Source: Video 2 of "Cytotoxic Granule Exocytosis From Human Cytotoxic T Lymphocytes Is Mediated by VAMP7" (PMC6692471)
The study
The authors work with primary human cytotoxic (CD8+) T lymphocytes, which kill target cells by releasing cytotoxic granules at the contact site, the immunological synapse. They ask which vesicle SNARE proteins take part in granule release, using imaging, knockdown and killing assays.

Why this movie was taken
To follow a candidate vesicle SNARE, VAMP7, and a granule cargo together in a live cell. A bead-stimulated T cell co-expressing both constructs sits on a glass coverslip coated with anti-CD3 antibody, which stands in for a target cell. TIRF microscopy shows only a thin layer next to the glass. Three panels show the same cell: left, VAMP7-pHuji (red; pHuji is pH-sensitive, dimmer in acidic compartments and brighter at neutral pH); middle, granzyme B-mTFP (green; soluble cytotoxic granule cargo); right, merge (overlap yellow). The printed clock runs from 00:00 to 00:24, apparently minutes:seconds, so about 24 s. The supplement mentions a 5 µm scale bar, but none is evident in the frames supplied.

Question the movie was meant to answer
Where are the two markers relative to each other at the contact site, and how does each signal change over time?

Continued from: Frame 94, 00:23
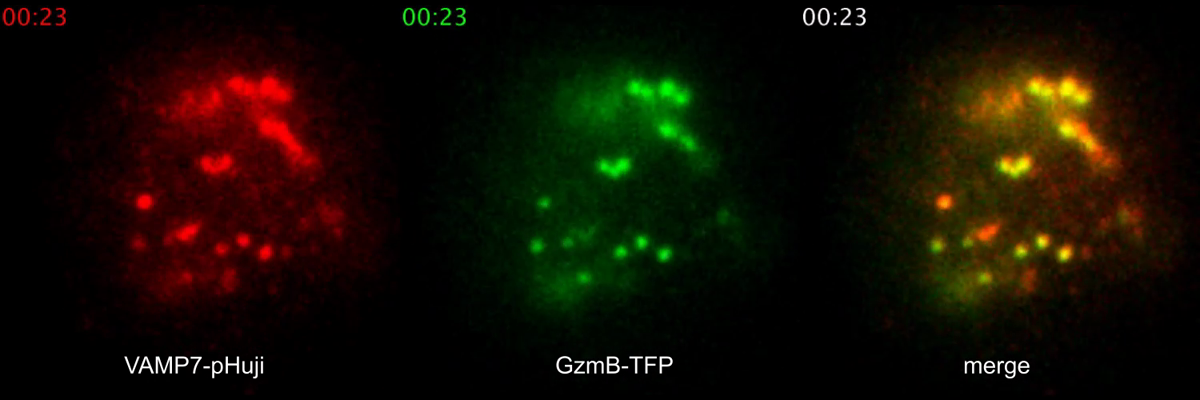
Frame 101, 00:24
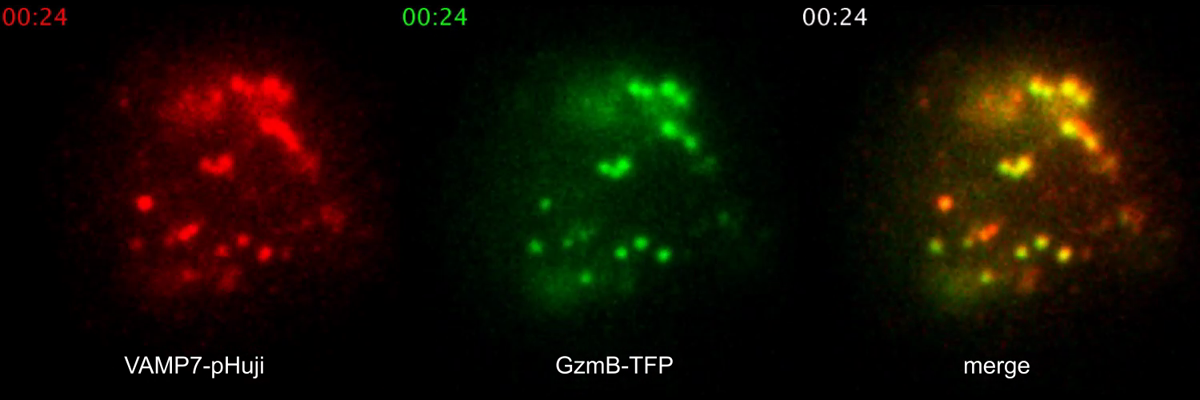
The T cell releases no further granule in this last second: the main cluster, the central pair and the granules beyond the lower arrowed site keep both VAMP7 and granzyme B, with only flicker in brightness. The granules that sharpened or blurred in the previous second hold their new levels, so that shift was a lasting change in their distance from the glass, through membrane reshaping or a small focus change.

The upper arrowed site still carries compact VAMP7-pHuji over a small granzyme B spot about 13 seconds after its abrupt cargo loss. That VAMP7 is probably held in a partly emptied compartment that has not visibly re-acidified, in a membrane cluster, or in an adjacent VAMP7 compartment. The VAMP7 streak beside the lower site was largely there before release. The lone granule's site is still empty; at the arc's outer end, a loaded neighbour has slid close to the vacated place rather than the lost granule returning.

Across the movie, VAMP7 sits on most cytotoxic granules, including those released, and its pHuji flare and spread accompany each granzyme B release, which ties it to the fusing granules. Co-localisation still cannot show that fusion requires it; that needs the knockdown.

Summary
A cytotoxic T cell engaged through its T-cell receptor by anti-CD3 brings lytic granules to the contact, where SNARE-driven fusion lets granzyme B out. At 00:00 this cell already holds some two dozen granzyme B granules near the membrane, many in a marginal arc, and most carry VAMP7. It probably releases six, one at a time: in a patch at one end of the arc (00:01), between the arc's outer end and the cell-edge pair (00:06), at the arc's outer end (flare 00:07, loss about 00:08), at the upper paired arrow (00:11), at the lower (00:12) and a lone granule (00:20). Each time, granzyme B falls abruptly with or just after a VAMP7-pHuji rise that spreads from the granule as a brief cloud. The cell-edge pair instead fades in both markers from about 00:12 over three seconds without a cloud, probably withdrawing with its cargo. Most of the main cluster stays loaded to 00:24.

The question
VAMP7 overlaps granzyme B on most granules at the contact (00:00), although some VAMP7 structures contain little cargo. Over time, VAMP7-pHuji brightens and spreads, and granzyme B is lost in the same frame or up to about a second later (00:01, 00:06, 00:07–00:08, 00:11, 00:12, 00:20). VAMP7 then falls to or below its earlier level, except that a compact spot stays about as bright as before at the upper arrow.

The movie answers location fairly clearly, within diffraction limits, and the sequence well for six events. It supports VAMP7 being on granules that fuse, but cannot show that fusion requires it.

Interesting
First, VAMP7 stays compact at the upper arrowed site for about 13 seconds after cargo loss, with a small granzyme B spot, while other granules lose or disperse their VAMP7 signal (00:12, 00:24). In cytotoxic T cells expressing synaptobrevin2-pHuji, about a fifth of signals also decayed slowly, attributed to slow pore widening or stable clustering (PMC10233144). An adjacent unfused compartment could look the same, because the spot was equally bright before release. Retention is well supported; the mechanism is a guess. Acid pulses or a membrane-impermeant quencher would test whether it is open to the outside.

Second, the densest cluster and the central pair stay loaded, whereas releases come from the arc's ends or more isolated granules. In other human cytotoxic T cells only a fraction of visible granules fuse (PMC4546685). Local actin or missing priming factors might restrain the cluster. Confidence is low with six events; map many fusions alongside actin and Munc13-4.

Third, the VAMP7-pHuji cloud crosses much of the contact and largely clears within about half a second, fast for a membrane-anchored SNARE. Granule proteases may clip pHuji free, so cloud spread may not equal SNARE spread. The cloud is well supported; its identity is a guess. A protease-resistant linker or a VAMP7 tag on the cytosolic side would test it.

